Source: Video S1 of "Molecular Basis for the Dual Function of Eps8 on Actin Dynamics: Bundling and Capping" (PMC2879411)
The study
The authors use purified proteins, electron microscopy, cultured cells and C. elegans to study how Eps8 interacts with actin filaments. One test is a cell-free motility assay: polystyrene beads 2 µm in diameter, coated with N-WASP, are placed in a medium of 7 µM F-actin (the actin was purified from rabbit muscle), 10 µM ADF, 2.4 µM profilin and 100 nM Arp2/3 complex, with or without a capping protein (gelsolin, or normal or mutated Eps8 fragments).

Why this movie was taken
It is the condition with no capping protein added, for comparison with the others. There are no cells and no fluorescent marker; it is a single greyscale phase-contrast panel (20x objective). Beads were incubated for at least 30 min before recording. Images were taken every 30 s for 20 min. No clock, scale bar or labels are printed in the frames. The paper does not identify the dark curved lines seen in the field.

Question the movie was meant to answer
How do an N-WASP-coated bead and its surroundings behave over 20 min when no capping protein is present?

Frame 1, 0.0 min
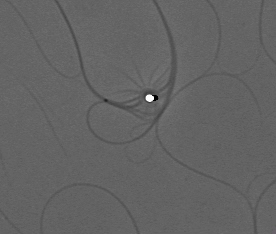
The system is a reconstituted version of the actin machinery that pushes membranes and some pathogens forward. N-WASP on the bead activates the Arp2/3 complex, which branches new filaments off existing ones. Profilin-actin feeds their barbed ends, and ADF disassembles older filaments to replenish the monomer pool. In comparable systems, capping most barbed ends raises the monomer pool and funnels it to the few open ends [PMC4506460]. It also promotes branching, because free barbed ends would otherwise tie up the nucleation-promoting factor [PMC8429771]. The resulting stiff, short-branched network breaks symmetry into a comet tail. Without a capper, barbed ends throughout the medium stay open, and filaments born at the bead can keep elongating. The movie tests whether directed movement is possible under those conditions.

After at least 30 min of incubation, the bead has no comet tail. A dense rim lies against it, already thicker on the side where thin strands fan out than on the opposite side. Other strands merge into thicker cables that curve around the bead. The strands are probably bundles of long, uncapped filaments, some perhaps grown from the bead; the paper does not identify them, and bundles formed in the medium could also have become attached. One frame cannot show whether anything is growing or moving.

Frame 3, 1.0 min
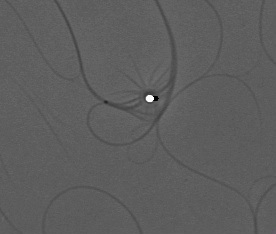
The bead is not being propelled: its position changes by only a small fraction of its diameter, with no tail forming behind it. The first two images are identical, so this change may represent only half a minute. In comparable reconstituted assays with a capper, beads typically cover a micrometre or more per minute, which would still be obvious here. Probably the N-WASP surface still nucleates branches, but the filaments around it push or tether without producing movement. The strands keep their fanned arrangement, though the frames cannot show whether polymerization continues at the bead.

The surrounding cables do shift slightly and unevenly, by up to a few tenths of a bead diameter: the dense knot where strands converge and the loops beyond it move a little, while the bead barely does. This means the cables are flexible and not rigidly locked to it. Slow flow, relaxation of bending or filament elongation could each explain this.

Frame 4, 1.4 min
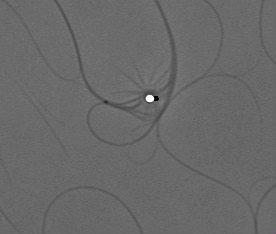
The bead stays held in place. Over this half-minute neither it nor the dense knot where the strands converge moves measurably, and no comet tail begins. The large loop and the fan of strands also keep their shape, so the small cable shifts seen earlier did not continue. That weakens steady flow as their cause and fits brief, local relaxation or thermal bending better.

A fixed outline does not mean the actin is inert. ADF may still be removing subunits while profilin-actin adds to open barbed ends, leaving bundle shape unchanged, but unlabelled filaments cannot reveal such turnover. Some strands between the knot and the cable beneath the bead look slightly more distinct, but this is too small a change to count as growth or bundling. The dark body beside the bead only flickers in outline, which favours an optical origin over an actin structure.

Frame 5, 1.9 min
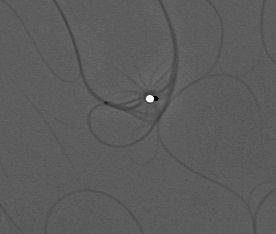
The bead is still held in place, with no tail, while the cables around it are moving again. The two thick cables flanking it have spread apart at their far ends, the right one bowing outward by a third to nearly half of a bead diameter and the left one by less. The loop below and its knot have shifted slightly away, and the distant arch by nearly half a diameter. Far to the left, one thin strand holds still while a fainter neighbour, which diverges from it, can be followed closer to the loop. These differing directions rule out a simple drift of the whole field.

The pause at 1.4 min was therefore temporary, so my preference there for brief relaxation was premature. Elongation of uncapped filaments within bundles pinned at some points could probably push their curves outward. Local flow or elastic rearrangement could do the same, and no free end is clearly seen advancing. The strands fanning from the bead do not measurably lengthen; some thin strands look fainter, but overall contrast also fell, so this is not evidence of disassembly by ADF.

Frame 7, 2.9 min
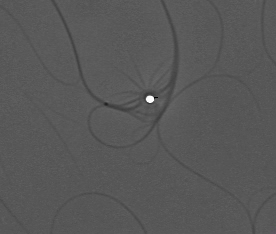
The bead is still held in place with no tail, moving by less than a tenth of its diameter, while the cables keep deforming in the direction they began. The far ends of the two flanking cables spread apart by roughly another quarter of a bead diameter each, and the distant arch shifts nearly half a diameter farther from the bead. The knot moves by about a fifth of a diameter, clearly more than the bead, so the strands between them are not rigid links.

Far to the left, the lower part of the thin strand swings toward the loop by about half a bead diameter, and its faint neighbour now runs from a fork with it almost to the loop's edge.

This persistence makes random thermal bending less likely and fits a sustained process. Elongation of uncapped filaments within held bundles would probably lengthen and push out the curves, but slow, uneven flow or stress relaxation could look the same, and no new strand or advancing tip identifies growth.

The rim remains thicker on the fan side of the bead, as at the start, but it shifts together with the bead and does not grow, so this is not evidence of symmetry breaking.

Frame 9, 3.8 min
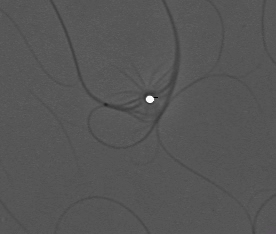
The bead is still held in place while the thin bundles around it begin to zip together. Far to the left, a thin strand and its fainter neighbour diverge at a fork. In the last half-minute the strand bows toward the bead by about one bead diameter. Its upper part now lies along the line of the neighbour, so the fork has moved toward the loop by about three bead diameters while the strand's lower part keeps its own course. This is probably side-by-side adhesion of two actin bundles, as polyvalent cations or crowding can cause in purified systems. The bow is also how an elongating bundle would buckle between held points, but the fork advances faster than filaments could plausibly grow. Sideways flow could have brought the two together.

Elsewhere the distant arch retreats by roughly another half diameter, and both flanking cables swing outward by about a quarter more. The knot barely moves, so the deformation is uneven.

The bead's rim remains denser on the fan side but does not extend into a tail, so there is still no evidence of symmetry breaking.

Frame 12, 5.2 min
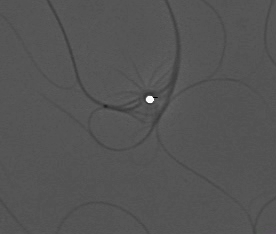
The bead is still stalled with no tail, while the two thin bundles on the far left finish zipping together. The fork between them advances toward the loop by about two and a half bead diameters in the half-minute to 4.3 min and reaches the loop's edge by 4.8 min. The joined stretch is darker than either strand was and nearly straight, as expected if the bundles now lie side by side. The lower part of the strand swings toward the loop and fades from view. At roughly 10 µm/min the fork runs several times faster than barbed-end elongation could drive it, so adhesion and elastic straightening explain this better than growth. A merger only in projection is less likely because the joined segment darkens and then stays in place.

Elsewhere the slow outward spread continues: the distant arch retreats steadily by about two-thirds of a bead diameter, and the flanking cables part further. The knot shifts by about a fifth. The strands fanning from the bead do not measurably lengthen. The bead's rim is unchanged, so no symmetry breaking is under way.

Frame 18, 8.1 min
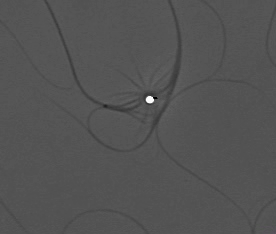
The N-WASP bead remains stalled, moving less than a tenth of its diameter in three minutes with no tail. Its rim stays about twice as thick on the fan side as opposite and does not change measurably. Any actin made at the surface is therefore not yet being organized into a one-sided network that can push.

The surrounding cables continue their slow spread. The two flanking cables part by roughly another third to half a bead diameter each at their far ends. The distant arch retreats by almost a full diameter, mostly before 6.7 min. The loop below becomes lopsided as its lowest point shifts toward the right cable, while the knot holds still. Uneven tension, flow or added filament length between held points could each do this.

One strand of the fan, the one leaning toward the left flanking cable, can now be followed nearly a bead diameter farther and looks slightly darker, while its neighbour has barely changed. Elongation of uncapped filaments or a tilt into focus could each explain this. Its bead end stays put while its outer part bends, suggesting that it is anchored at or near the bead.

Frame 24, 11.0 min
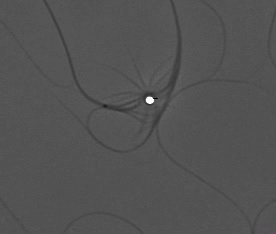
The actin strands fanning from the bead now appear to be lengthening and thickening, with no sign of rapid propulsion. Two neighbouring strands on the side away from the loop stay rooted at the bead. Each can be traced farther, one by about a bead diameter and the other by half to nearly two depending on how faint an end is counted, and both become about a quarter darker along their length. Cables elsewhere do not darken, so a general focus change is an unlikely cause, although tilting of the fan itself into the focal plane remains possible. Uncapped filaments fed by profilin-actin would probably do this, with more filaments joining each bundle as it extends. The images cannot tell whether subunits join at the bead or at the distal ends.

Meanwhile, the rim on the side facing these strands begins to thicken. Its outer edge holds still while the bead moves away from it by a little under a tenth of its diameter, but no tail forms. Growth along separate, flexible strands would push poorly compared with a short, dense branched network. The surrounding cables still spread, but more slowly, and the knot holds still.

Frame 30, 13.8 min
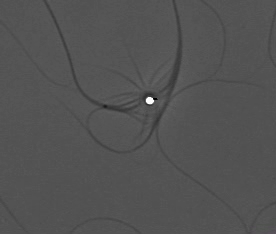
The strands rooted at the N-WASP bead continue to gain actin while the bead is not propelled. The two followed earlier darken further along their length with their bead ends fixed. One can be traced about a bead diameter farther and the other about half as much. Sustained darkening and advance, without the same change in the distant cables, strengthens the case for uncapped filaments elongating and bundling, probably fed by profilin-actin. The outer ends are faint, though, so tilting into focus is not excluded. On the opposite side, strands running from near the bead toward the loop also become easier to follow, which could be extension, bundling or reorientation.

Actin assembly on several sides would give little net push, and long, flexible strands would bend rather than drive the bead. The rim facing the fan grows denser by about a fifth. Its outer edge stays put while the bead shifts a further twentieth of its diameter away, a displacement too small to count as symmetry breaking.

The knot and flanking cables barely move, while the distant arch retreats by more than another half diameter, showing that the remaining deformation is mostly away from the bead.

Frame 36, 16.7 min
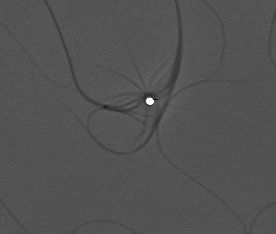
The N-WASP bead now creeps slowly away from a growing actin layer. The dense rim on its fan side has become a small cap, about a fifth denser than three minutes ago, probably branched actin accumulating faster on that side. The bead shifts about a tenth of its diameter away from the cap, while the cap's outer edge stays put and the knot moves less than half as far. The bead is therefore not simply being carried with its attached strands. New actin inserted at its surface may be pushing it weakly, though no tail forms and stage drift or pulling by strands on the other side cannot be excluded.

The fan strands keep darkening along their length, but tip advance is less even: one gains about half a bead diameter at its faint tip, while its neighbour can be traced no farther. Filaments may be adding to existing bundles more than extending them.

From about 15 min, faint strands appear beyond the right flanking cable, and by the end some lie below the loop. They could be uncapped bundles extending past the cables, or existing ones coming into focus. The distant arch retreats only about a third of a bead diameter.

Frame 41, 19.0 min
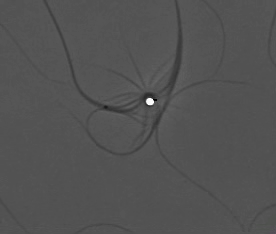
The dense actin cap on the N-WASP bead's fan side keeps thickening as the recording nears its end, by about another tenth. This probably reflects branched actin still accumulating there, though a small focus change could contribute. The bead shifts by a few hundredths of its diameter away from the cap, continuing its creep, while the cap's outer edge holds still; the cap does not lengthen into a tail. Local assembly is therefore not enough to produce fast movement here, perhaps because the actin around the bead stays too loose to push.

One fan strand can be followed a little more than a bead diameter farther by 18.1 min, reaching toward the left flanking cable, but its outermost part then becomes fainter; its neighbour does not clearly lengthen. Elongation remains plausible but unproven. The faint strands below the loop also fade, making focus a likelier explanation for their earlier appearance than new growth.

The knot and flanking cables hold nearly still, while the distant arch retreats by nearly another half diameter.

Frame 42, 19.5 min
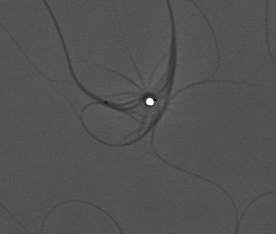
The actin cables lurch suddenly while the N-WASP bead stays put. Within 30 s the distant arch, which had been retreating, moves back toward the bead by about three bead diameters. The loop's lower edge shifts by just over one, the far end of the right flanking cable swings inward by one, and the knot moves by about half, while the far end of the left cable holds still. The long strand running from the loop bends into a sharper curve. Reported barbed-end growth rates would add only about 2 µm in this time, even if all the profilin carried actin. Release of stored bending after an attachment slips, or a burst of flow, is therefore likelier. The reversal also weakens elongation as the explanation for the arch's earlier slow retreat.

Strands between knot and bead swing with the knot but keep their bead ends, supporting anchorage there. Since the bead does not follow so large a cable movement, its slow creep is unlikely to be simply the cables carrying it. It may be held by the glass, which could also contribute to its stalling. The cap persists without forming a tail.

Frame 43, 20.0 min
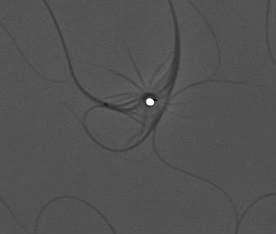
The actin cables keep rearranging after the lurch, more slowly, while the N-WASP bead ends the recording with a cap but no tail. The loop's lower edge moves away from the bead by about two-thirds of a bead diameter, the right flanking cable bows outward by about half, and the knot shifts by about a quarter. The distant arch moves sideways by roughly a diameter and about half as far toward the bead. Such unlike directions rule out uniform drift and fit elastic relaxation after a slip, though uneven flow remains possible. Strands between bead and right cable swing with it but keep their bead ends. One fan strand's faint tip can be followed slightly farther, too weakly to establish growth.

Over 20 min, the cap never became a tail, and the bead only crept away from it, by nearly half its diameter in all, part of which could be drift. This fits uncapped filaments failing to build a stiff, one-sided pushing network, but attachment to glass or surrounding cables could also hold the bead. Only comparison with capped conditions can show that capping is what was missing.

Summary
This reconstituted system couples N-WASP-activated Arp2/3 branching at a bead to barbed-end growth, probably from profilin-actin, while ADF recycles older filaments. Without a capper, filaments at the bead and in the medium can all keep elongating. At 0.0 min the bead has a rim, already thicker on one side, a fan of strands there and curved cables nearby, but no comet tail. The cables deform slowly and unevenly until 19.0 min. Between 3.3 and 4.8 min two thin bundles far from the bead zip together. From about 8 min, strands rooted at the bead darken and can be traced farther out, and from about 10 min the rim beside them thickens into a cap that persists to 20.0 min.

Compared end to end, the bead creeps away from that side by nearly half its diameter, about 0.9 µm, too slowly to stand out from one frame to the next. At 19.5 min the cables lurch, probably by elastic release or flow, without carrying the bead along.

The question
Largely answered for this bead. Without a capping protein, it shows no comet tail or rapid propulsion over 20 min. It keeps a fan of long strands, builds a one-sided cap and creeps at only about 0.04 µm/min. In the paper's companion movie with gelsolin, a bead with a long smooth tail runs at about 3 µm/min, some seventy times faster. Beads with the Δcap Eps8 mutants stall among long cables much as here. Together these support the idea that capping turns assembly at the bead into propulsion. Long, uncapped filaments probably form a network too loose to push well. Free barbed ends may also tie up the nucleation-promoting factor [PMC8429771] and draw monomer away from the bead. The movie cannot show network stiffness, filament ends or monomer use, and adhesion and tethering are not excluded. One bead per condition cannot settle the cause.

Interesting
1. From about 3 min the cap's outer edge stays nearly still while the bead moves about 0.7 µm away and the gap fills; before that, bead and rim shift together, which could be drift. New actin at the surface may be pushing weakly, as in very slow symmetry breaking. Moderately sure of the displacement, less of its cause. Adding labelled actin midway, with fixed fiducial beads and Arp2/3 inhibition, would test this.

2. Two fan strands become traceable about 5 to 6 µm farther and about twice as dark by the end, while their bases stay at the bead. Several cables elsewhere do not darken, so focus alone is unlikely. They may be bundles of uncapped filaments gaining both length and filaments. In related assays, low capping-protein levels likewise favour long bundles over branched networks [PMC3281059]. Fairly sure of the change, less of its cause. Two-colour actin pulses in TIRF would show whether growth is at the bead or the tips, and adding gelsolin should stop barbed-end growth.

3. The thin bundles show both adhesion and stored bending: one fork zips shut at roughly 10 µm/min, and the arch jumps back by about three bead diameters at 19.5 min. Both are too fast for elongation. Sure of the movements, unsure of what drives them. Varying magnesium would test the adhesion, tracer particles would reveal flow, and labelled phalloidin would show whether the cables are actin.

